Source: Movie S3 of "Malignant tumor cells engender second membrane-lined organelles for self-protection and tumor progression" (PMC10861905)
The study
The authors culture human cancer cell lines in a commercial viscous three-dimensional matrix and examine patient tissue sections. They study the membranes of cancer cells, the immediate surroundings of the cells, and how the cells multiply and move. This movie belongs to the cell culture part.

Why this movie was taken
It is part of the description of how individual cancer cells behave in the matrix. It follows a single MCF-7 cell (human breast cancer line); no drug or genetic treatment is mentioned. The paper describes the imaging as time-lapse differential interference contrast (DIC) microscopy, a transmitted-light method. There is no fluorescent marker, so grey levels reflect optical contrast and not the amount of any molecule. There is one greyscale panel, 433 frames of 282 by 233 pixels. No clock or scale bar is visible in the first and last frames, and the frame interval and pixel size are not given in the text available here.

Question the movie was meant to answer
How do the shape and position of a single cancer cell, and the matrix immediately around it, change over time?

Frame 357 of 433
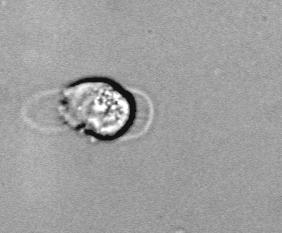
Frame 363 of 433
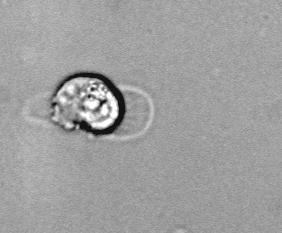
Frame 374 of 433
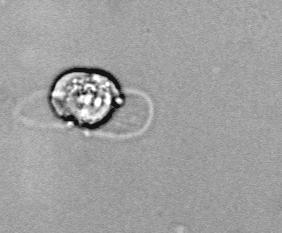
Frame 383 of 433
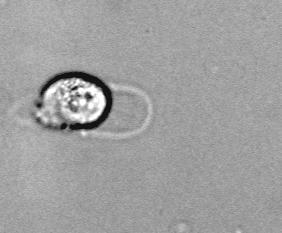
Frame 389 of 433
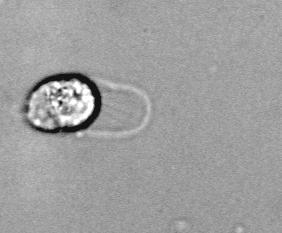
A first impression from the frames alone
One wall lengthens behind the cell with the bright body as a marker, while the opposite wall hardly moves. Frames: the bright body at the notched flank follows the leaving cell by well over half a cell diameter from 357 to 433, while the far capsule end shifts only slightly. The wall between body and far end therefore becomes about one and a half times as long, without visibly thinning. A slight kink on the opposite wall stays close to the far end from 401. In the last frames the wall on the body's side seems to stop at the body. Inference: the body may mark the drawn-out edge of a stretching sheath, a site where wall is added, or a particle sliding on it. A simple passive mould in the matrix would not obviously lengthen on one side only.

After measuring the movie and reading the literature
One capsule wall stretches as the gel moves
In one filmed breast cancer cell, the capsule wall on one side is drawn out along its whole visible length while the gel around it moves the same way, so the bright spot on the wall looks like a passenger rather than a growth site; what pulls the gel is unknown.

This concerns one cell in one capsule. What causes the motion, and what the wall is made of, cannot be tested in this unlabelled movie.

The core observation holds. The bright body follows the departing cell by about 38 px between frames 355 and 433, while the far end shifts about 6 px, so the distance between them grows about 1.5-fold. The wall does not visibly thin.

Does the body grow the wall, slide on it or ride with it? Fainter marks in the same wall move too. Of 12 automatically chosen seeds, 9 pass a there-and-back test and all 9 move left, from 36 px at the body to 11 px near the tip. Three are the body and its flanks, leaving at most six others. A quiet wall gives 0 to 2 px, and noise gives motion in the other direction, although a third of noise seeds also pass, so the ordered pattern rather than any single mark carries the claim. The body therefore most likely rides on a wall drawn out along its visible length; a growth site confined to the body is not supported.

The contrast with the opposite wall is weaker than stated. That wall moves about half as far late in the movie, by only two or three usable marks. In frames 400-429 its strain slope, 0.13, equals that of the body's side, 0.14. Unequal displacement is seen; unequal stretch is not established.

The gel moves as well. In frames 369-429 gel just below goes left about 20 px near the cell and about 10 px near the tip; gel above goes mostly 6 to 9 px. The method recovered artificial shifts of 9 and 18 px but not 0 or 4 px. Earlier, with the cell parked at the right, the untouched left end advanced 28 px. All five gel windows beside it moved the same way with the same timing, 22-23 px below and 15-16 px above. I infer that the wall is coupled to, or lines, a straining gel. Against a purely passive follower, the wall outruns gel 12-25 px away about two-fold, leaving room for cell drag, slip or added material. The source of the pull is not seen.

The paper calls these fragments well anchored and credits vesicles for growth; its Fig. S9A ends near frame 260 and Fig. S8 shows only the vesicle model. The nearest paper I opened, PMC6175826, already shows cancer cells displacing gel and leaving lasting channels. What remains is a single-capsule description of wall and gel moving together, useful mainly as a caution when capsule lengthening is read as membrane growth.

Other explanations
(1) Wall added only at the bright body (a vesicle-insertion idea). Against: the marks spread apart along the whole visible wall, not just next to the body. About 5%.
(2) Distributed insertion along the wall, with or without stretch. For: length grows without thinning and wall outruns gel. Not separable without labels. About 12%.
(3) Elastic sheath dragged by the cell and slipping relative to the gel. For: wall moves ~2x gel at 12-25 px. Against: gel follows, and the left end advanced when untouched. About 13%.
(4) Particle sliding on a static wall. Against: neighbouring marks move too, 9 of 9, where a quiet wall gives 0 to -2 px. About 2%.
(5) Tilt or focus as the sole cause. About 3%. Stage drift: under 1%, excluded by the gradient.
(6) Rigid mould in an unmoving matrix: excluded, since the gel moves. A mould in a deforming gel is part of the main reading.

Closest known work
Nearest opened besides the source: PMC6175826 (passages). Breast cancer cells in plastic hydrogels displace the gel (bead maps) and leave lasting channels with densified edges that persist after cell lysis. Same: a cell-strained gel with a persistent edged cavity. Differs: MDA-MB-231, channels 2-3 um wide, no tracking of marks in the wall; MCF7 did not show the plasticity-dependent morphology.
PMC10861905 (source, opened): same movie; capsule deformation and elongation, no wall or gel tracking.
PMC6478854 and PMC5640679 (abstracts only): long-range gel deformation by fibroblasts; basement membrane pulled and stretched by fibroblasts.
Left as new: in one capsule, ordered drawing-out of the wall, with gel moving alongside and a cell-free end advancing with the gel. Five searches found no such description, which is not proof of absence.

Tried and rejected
- Whole-field phase correlation: inconsistent, dominated by camera pattern and cell.
- First patch tracking: stuck on static structure, including on the walls; discarded. The 3-frame-lag version under-read synthetic shifts by ~25-35%; replaced by 12-frame lag.
- Polar contour for arc length cut across the lumen; straight distances used.
- Lower ridge jumped onto the cell at frames 390-398; interpolated.
- Strongest lower streak ended at 87 px on the inner half but 95 on the outer half: about 8 px disagreement.
- Upper-wall marks: 2 of 4 and 3 of 7 pass; too few for a firm strain.
- Noise null: 6 of 18 seeds pass the there-and-back test, so that test alone is not enough.
- Bright-body identity before ~frame 349 was lost.
- Width falls ~10% at fixed positions, but the tip shape changes; no narrowing claimed.

